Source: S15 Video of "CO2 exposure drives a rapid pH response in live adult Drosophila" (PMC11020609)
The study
The authors image a genetically encoded pH sensor in living, intact adult female Drosophila given a short pulse of CO2, the common fly anaesthetic. They compare control flies with flies lacking all six Imaginal disc growth factors (Idgfs, chitinase-like proteins).

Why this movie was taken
It is one of 11 Idgf-null recordings. The sensor, tpHusion, is expressed ubiquitously and tethered to the plasma membrane. It joins SEpHluorin (green, brighter at higher pH) to FusionRed (magenta, relatively insensitive to pH). The fly is glued ventral side down and an ovarian egg chamber is imaged by confocal through the abdominal cuticle. Single merged panel; the yellow line outlines the main-body follicle cells where the authors measured each channel. 100% CO2 is turned on at 1 min and off at 2 min (clearing from the chamber takes some extra time). Frames are 15 s apart, clock 00:00 to 10:00 min:sec. Scale bar 50 µm.

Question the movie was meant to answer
Does the green signal, relative to magenta, change in the follicle cells during or after the CO2 pulse, and if so when and how?

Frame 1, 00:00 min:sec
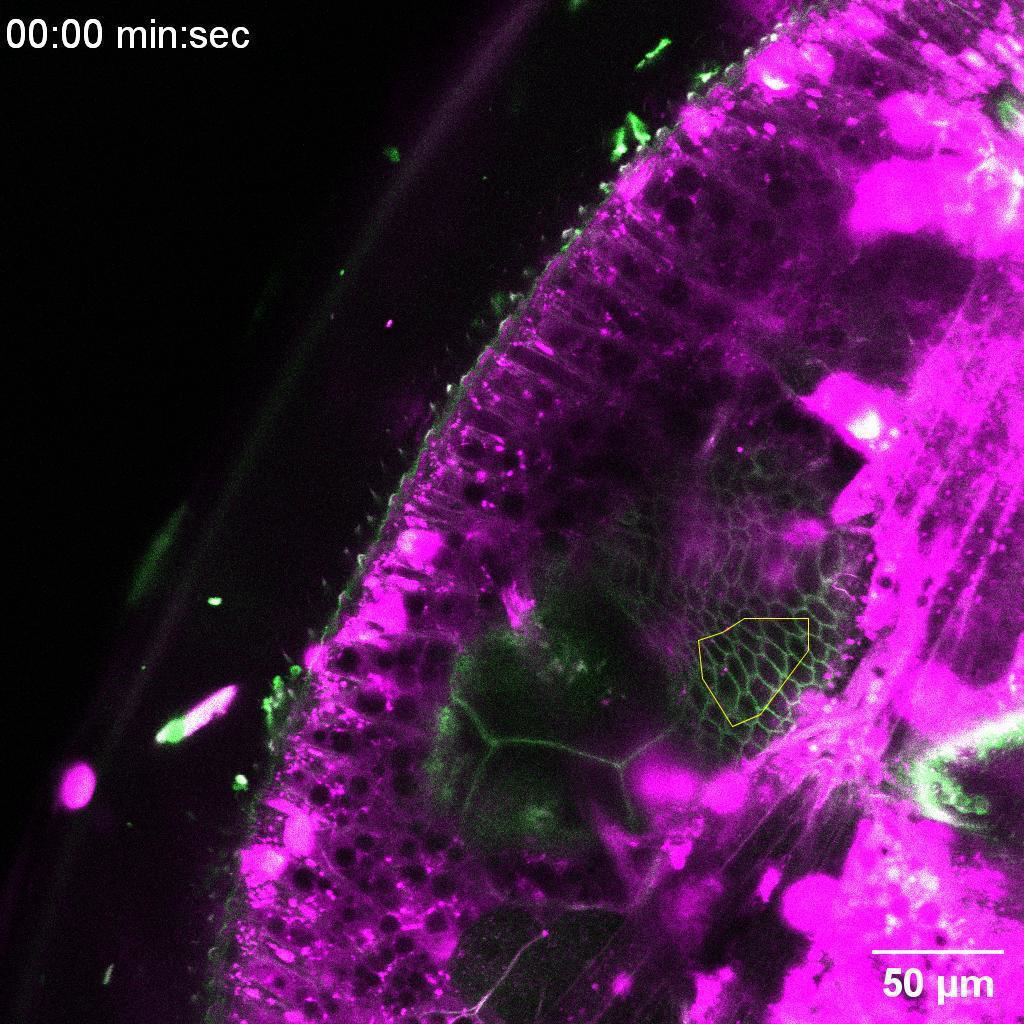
The egg chamber is resting before CO2 exposure, its follicle epithelium and germline inside a living female that lacks all six Idgfs. Main-body follicle cells form the close-packed polygonal mosaic within and around the outlined region. The much larger cell outlines beside them are probably nurse cells, which supply the oocyte. Near the cuticle, the vacuole-filled tissue is probably fat body, and the fibrous bands toward the body interior are probably muscle. Their intense signal in the FusionRed channel may include sensor in acidic compartments, where SEpHluorin is quenched, autofluorescence, or possibly the dsRed marker that the null flies carry with their Idgf1 deletion.

Flies take in gas through spiracles and air-filled tracheae, so CO2 can reach tissues quickly. It crosses membranes and hydrates to carbonic acid, releasing protons and bicarbonate; carbonic anhydrase speeds this up. Buffering and acid-base transporters oppose the load, and CO2 washout removes it. Acidification should dim SEpHluorin relative to FusionRed. The experiment asks whether and when this happens, and whether recovery is normal without Idgfs, which are secreted chitinase-like proteins.

At baseline, SEpHluorin clearly outlines the follicle-cell membranes and outweighs FusionRed there, so the sensor is well placed to report a fall in pH. This merged image cannot give an absolute pH, and one frame cannot show that it is steady.

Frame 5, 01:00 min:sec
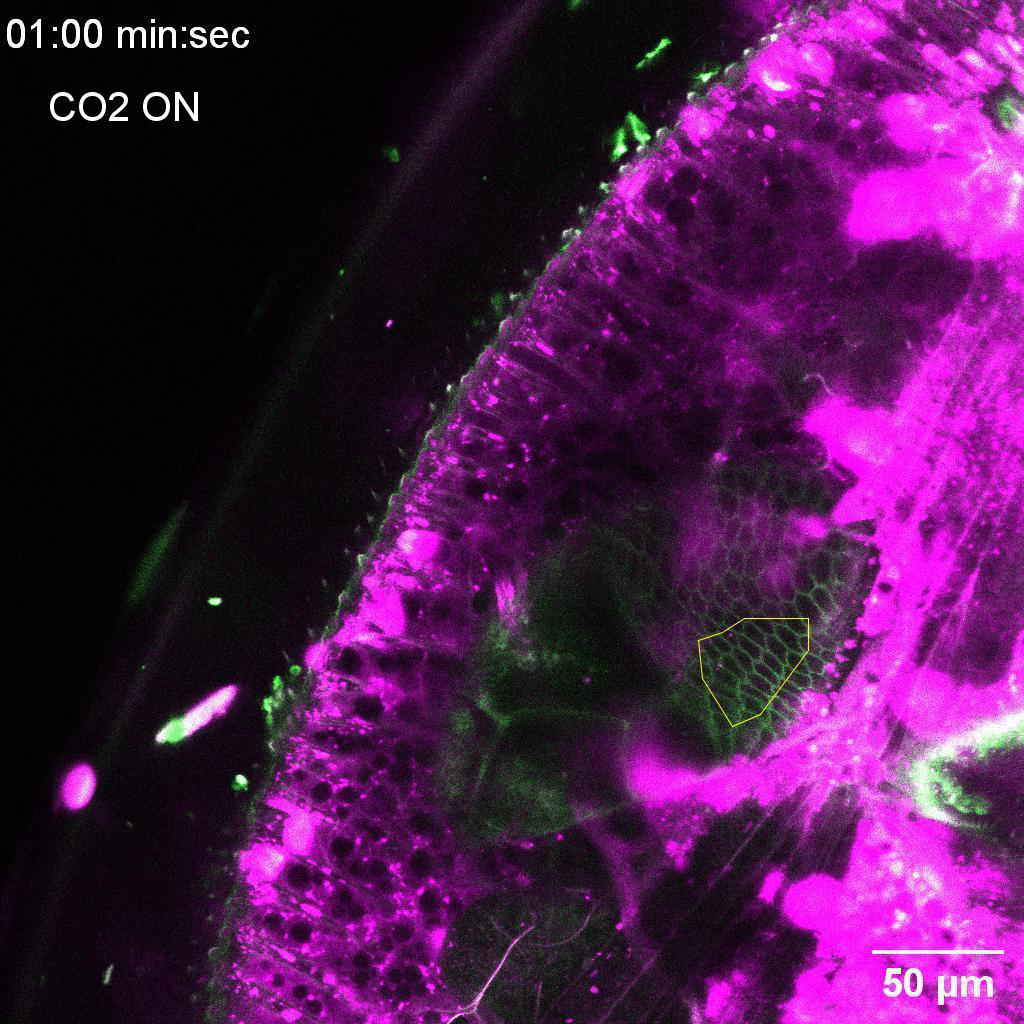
The follicle cells hold a stable pH signal through the minute before CO2. SEpHluorin outlines their membranes and stays dominant over FusionRed at every time point up to 00:45, which supplies the steadiness that a single frame could not. At 01:00, as the gas is switched on, the mosaic is still SEpHluorin-dominated, so no clear acidification has begun. That is expected if CO2 has only just started to enter the chamber and tracheae.

What changes between 00:45 and 01:00 is mechanical. The egg chamber shifts with the neighbouring muscle and other internal tissue while the cuticle stays put, and the outlined follicle cells now look narrower. Contraction of ovarian or abdominal muscle probably caused this, either spontaneously or as a very early reaction to the gas; the timing cannot separate these. The fainter borders of the presumed nurse cells are more likely membranes leaving the focal plane than a fall in pH, since nearby follicle membranes keep their SEpHluorin.

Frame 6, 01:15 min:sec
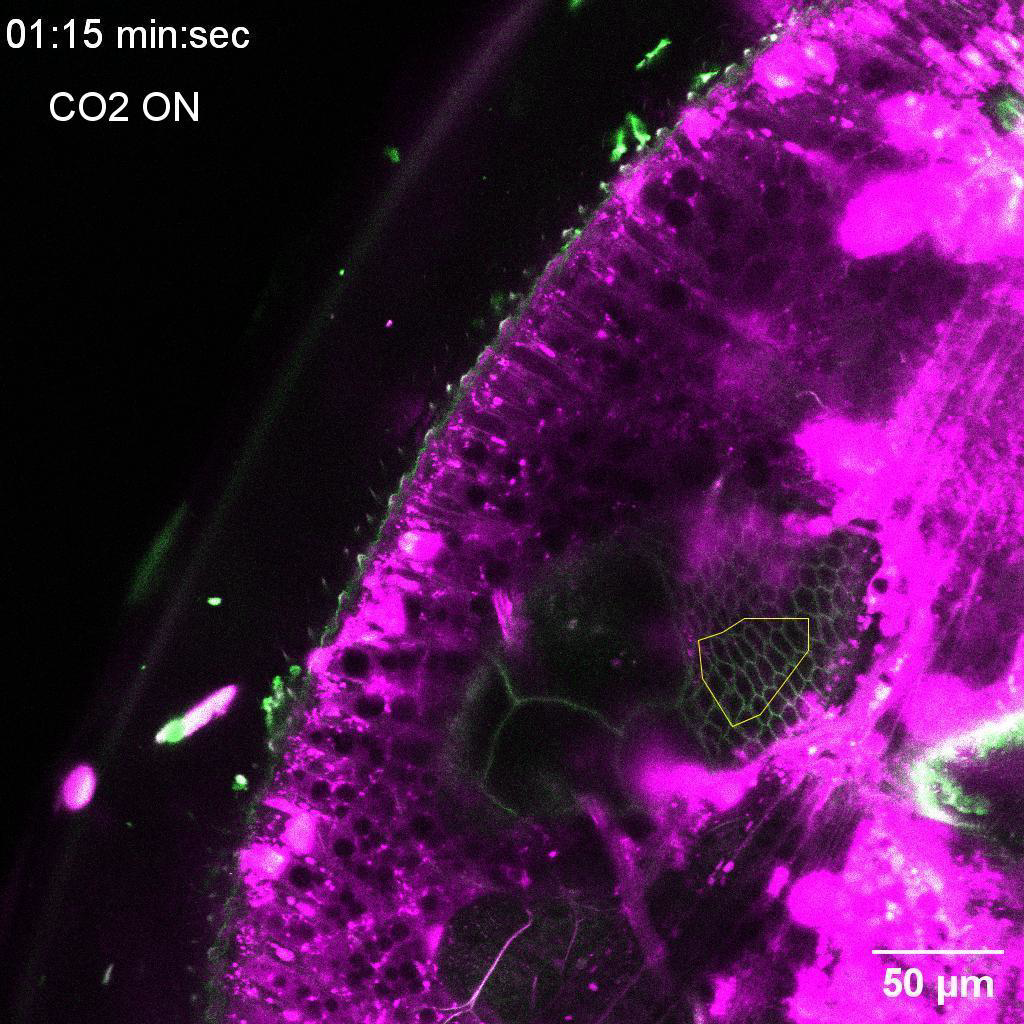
The follicle cells are probably starting to acidify, within about 15 s of CO2 being switched on. Their membranes stay sharply outlined, but SEpHluorin has dimmed and its lead over FusionRed has shrunk, so many borders are now close to an even mix, most clearly toward the adjoining muscle. Focus loss alone should dim both fluorophores together, and the cuticle's own signal holds steady, so a fall in pH fits better. CO2 arriving through the tracheae and hydrating inside the cells would release protons faster than buffers and transporters can remove them. The drop is still partial, and one time point after movement needs confirmation.

The egg chamber has also shifted again and the follicle cells look less squeezed, probably because the nearby muscle has relaxed. Sharp borders have reappeared between the presumed nurse cells, which supports the earlier view that they had left the focal plane. These borders still carry visible SEpHluorin, so quenching there is incomplete.

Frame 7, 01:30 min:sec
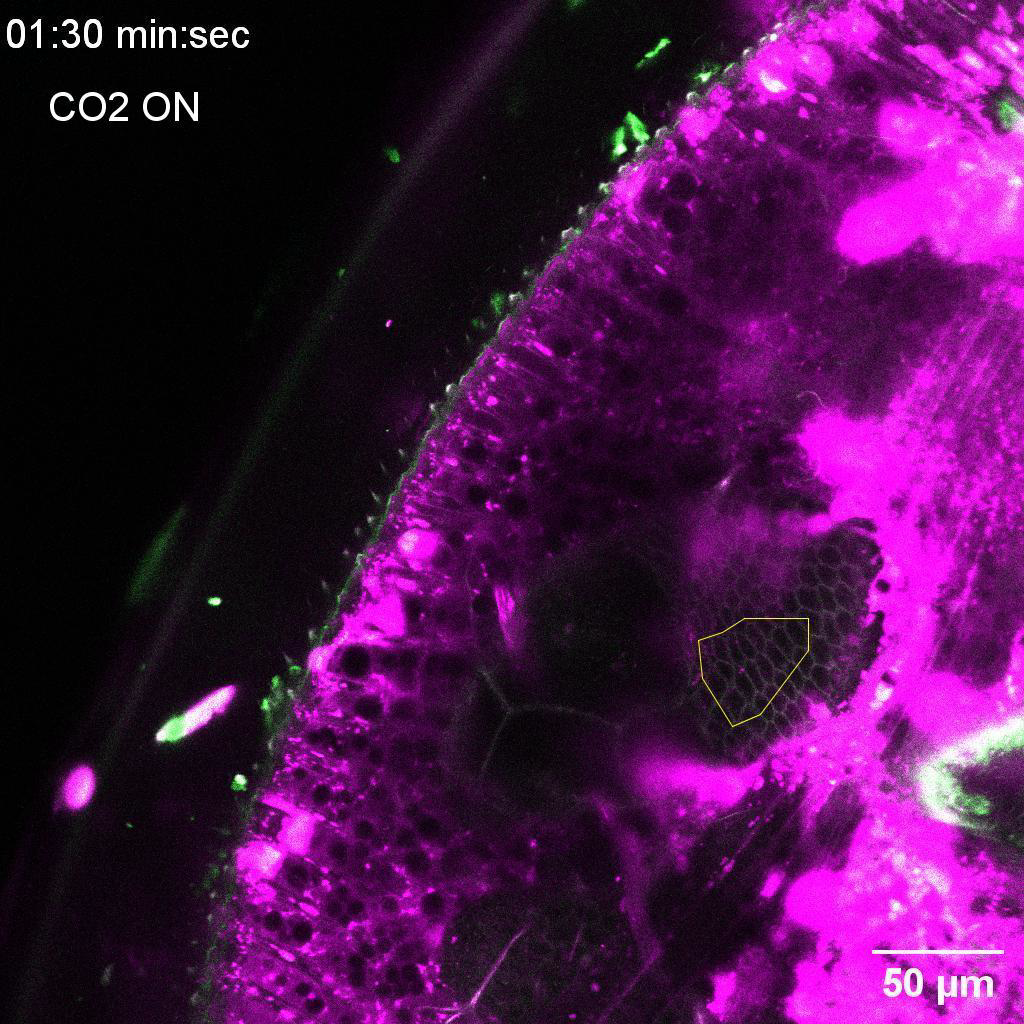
The follicle cells are still acidifying 30 s into the CO2 pulse, which confirms the fall suspected at 01:15. The same polygonal mosaic is still resolved in and around the outlined region, but its borders have lost their SEpHluorin excess altogether and FusionRed now leads: SEpHluorin has fallen to less than half of its pre-CO2 strength, while FusionRed has dropped by only about a sixth. About three quarters of the eventual fall in their ratio has happened in these 30 s. The cuticle and the debris outside the fly are little changed, and a small tissue shift would not selectively remove SEpHluorin across the whole epithelium.

The presumed nurse-cell borders dim and lose their SEpHluorin dominance too, so the germline is probably acidifying along with the follicle cells, although some of their dimming could be focal drift. Such a widespread response fits CO2 diffusing freely through membranes and being hydrated inside each cell. Proton production is evidently still outpacing buffering and acid extrusion, with no recovery visible. Cell outlines remain intact, so this looks like a chemical load rather than damage. Whether the loss of Idgfs affects its size cannot be judged without controls.

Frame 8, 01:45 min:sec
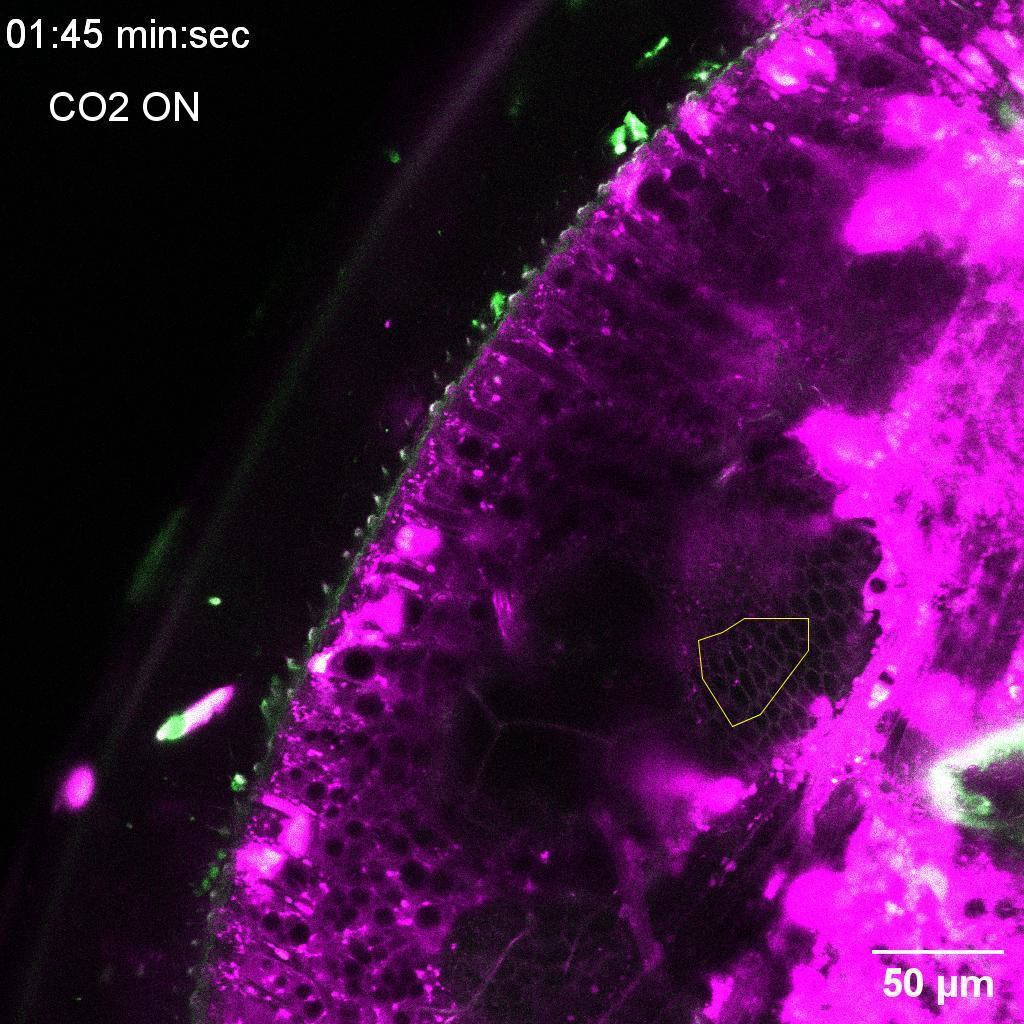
The follicle cells acidify further 45 s into the CO2 pulse. Their mosaic has barely moved, but SEpHluorin on its borders has dropped to about half the strength of FusionRed, so FusionRed clearly leads. SEpHluorin in the outlined cells is now roughly a third of its pre-CO2 level. The presumed nurse-cell borders follow the same course, fading from SEpHluorin-tinted to faint and neutral or FusionRed-tinted. This strengthens the case for germline acidification, although some focal drift there remains possible. With gas still flowing, CO2 hydration is probably still outrunning buffering and acid extrusion, although this step down is smaller than the two before it.

The internal organs are still moving: the fibrous tissue and the bright lobes beside it shift, and a darker gap opens between them. Residual muscle activity or passive relaxation as anaesthesia sets in could explain this. The edge of the abdominal wall also moves outward by several micrometres, but debris outside the fly has begun to dim, so a changed focal plane probably contributes. It cannot account for the selective loss of SEpHluorin, most of which came earlier. The follicle epithelium stays intact.

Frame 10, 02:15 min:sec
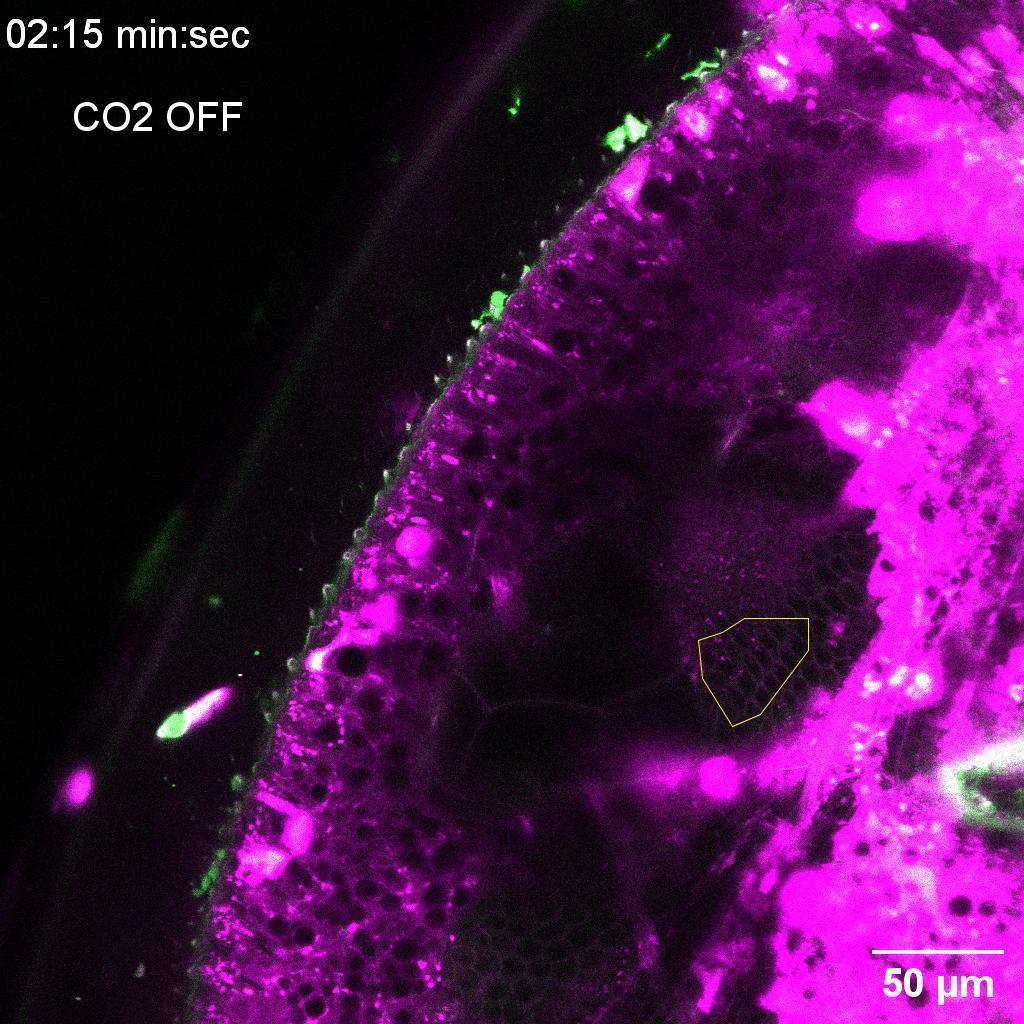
The follicle cells remain acidified as the gas is switched off, with no recovery by 02:15. Their borders are as dim at 02:00 and 02:15 as at 01:45, with SEpHluorin steady at a little under half the strength of FusionRed, so pH has reached a floor as far as this sensor shows. Residual CO2 in the chamber, tracheae and haemolymph probably keeps feeding hydration, so acid extrusion and washout have not yet visibly won. This delay need not reflect the missing Idgfs, because the chamber itself takes time to clear. SEpHluorin this dim could also hide a small pH change.

The organs barely move until 02:00, then shift noticeably by 02:15: muscle and bright lobes rearrange, and the outlined follicle cells sit in a slightly different plane. More FusionRed-rich spots now stand out there, possibly acidic vesicles brought into focus rather than newly made. Debris outside the fly has dimmed too, so the whole specimen has probably moved relative to the focal plane. A second faint polygonal mosaic, probably a neighbouring egg chamber's follicle epithelium, also becomes clearer. The movement could be residual or returning muscle activity, or passive settling. The epithelium stays intact.

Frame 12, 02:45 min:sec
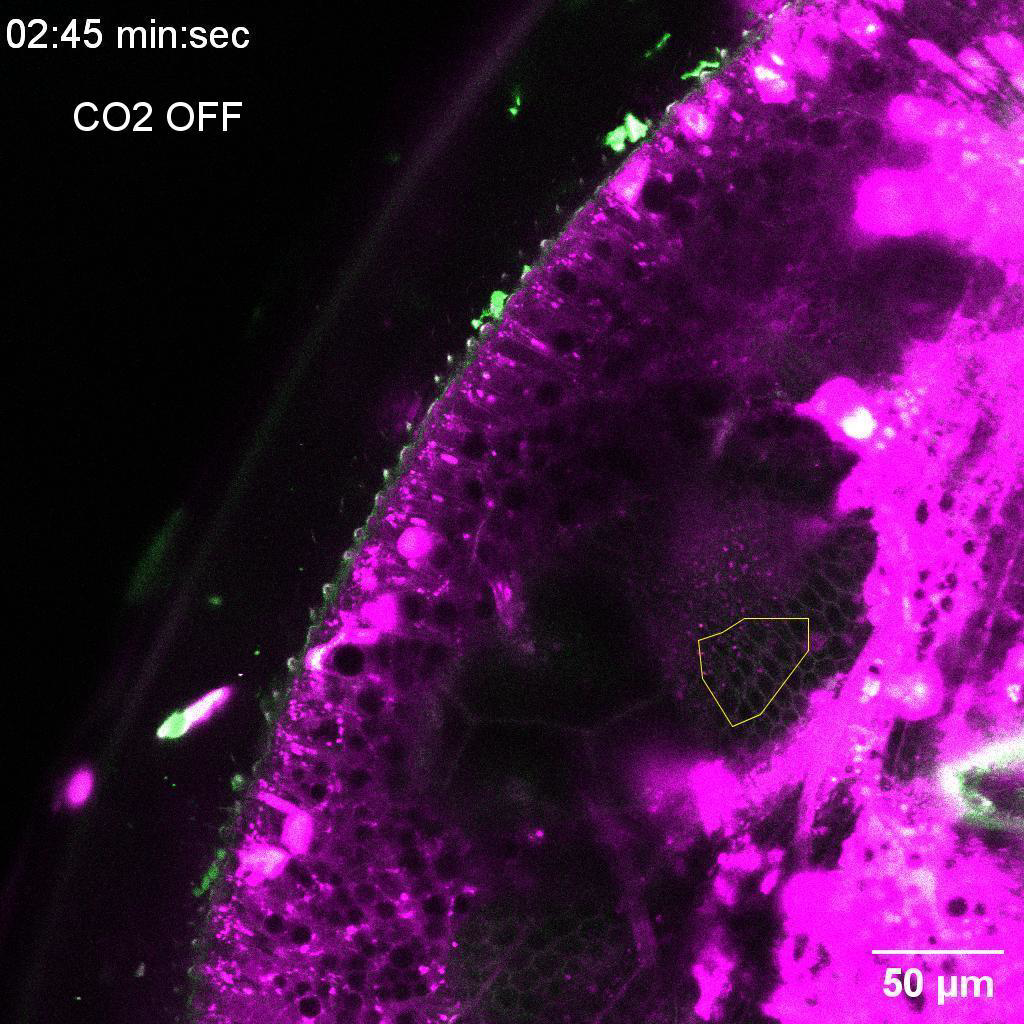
The follicle cells are starting to recover from acidification. SEpHluorin rises first at 02:30, about 30 s after the gas was turned off, and again at 02:45, which brings back a little over a quarter of the lost ratio to FusionRed. FusionRed still leads on their borders, but the mosaic is clearer and a faint SEpHluorin tint is returning, mainly in the cells beside the muscle. As CO2 leaves through the tracheae, hydration should run in reverse and consume protons, and acid extrusion may add to this. FusionRed changes little over the same two steps, so tissue movement is unlikely to explain the whole gain. Later time points must show whether it holds; if it does, the onset of recovery does not strictly require Idgfs.

The presumed nurse-cell borders remain faint and shift position, so germline pH is hard to follow here. Muscle and the adjoining bright lobes keep rearranging, probably through residual or returning contraction. FusionRed-rich spots persist in and near the outlined follicle cells, consistent with acidic vesicles.

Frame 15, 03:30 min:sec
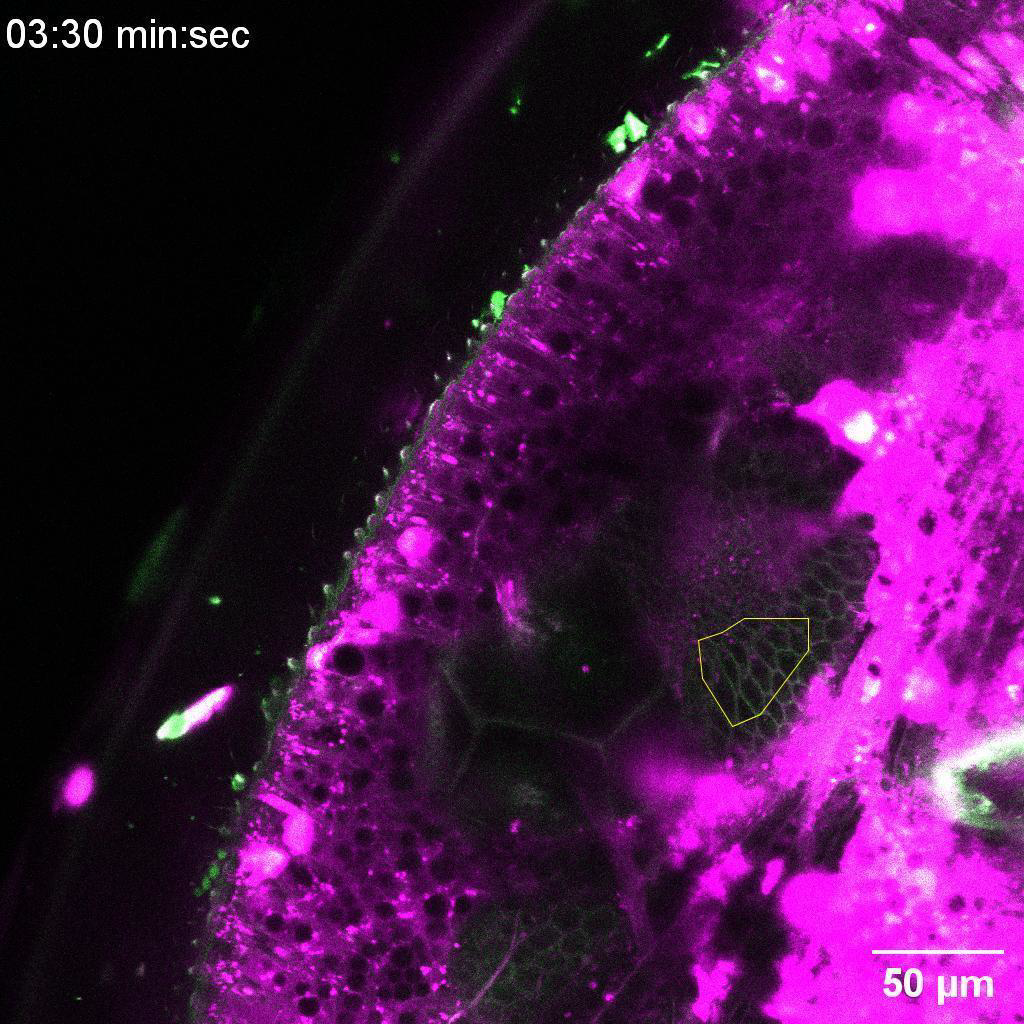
The follicle cells are clearly recovering from acidification, as the rise begun by 02:45 continues. Over the next 45 s their borders steadily sharpen and regain SEpHluorin at each time point, and by 03:30 SEpHluorin has drawn about level with FusionRed across the outlined mosaic. Roughly two thirds of the lost ratio has returned, so recovery is still partial. Two other tissues brighten with them: the presumed nurse-cell borders become clearer with a faint SEpHluorin tint, and so does the neighbouring follicle mosaic. FusionRed in the outlined cells hardly changes, and a shared rise fits CO2 leaving the whole body better than focus drift, though movement of the muscle and a slight change of plane may add some sharpness.

CO2 loss should pull bicarbonate and protons back into CO2 and water. Any protons already exported, or bicarbonate taken up, during the pulse would then push pH upward, so an overshoot above baseline is possible. Recovery can evidently proceed without Idgfs, but whether its rate is normal needs controls.

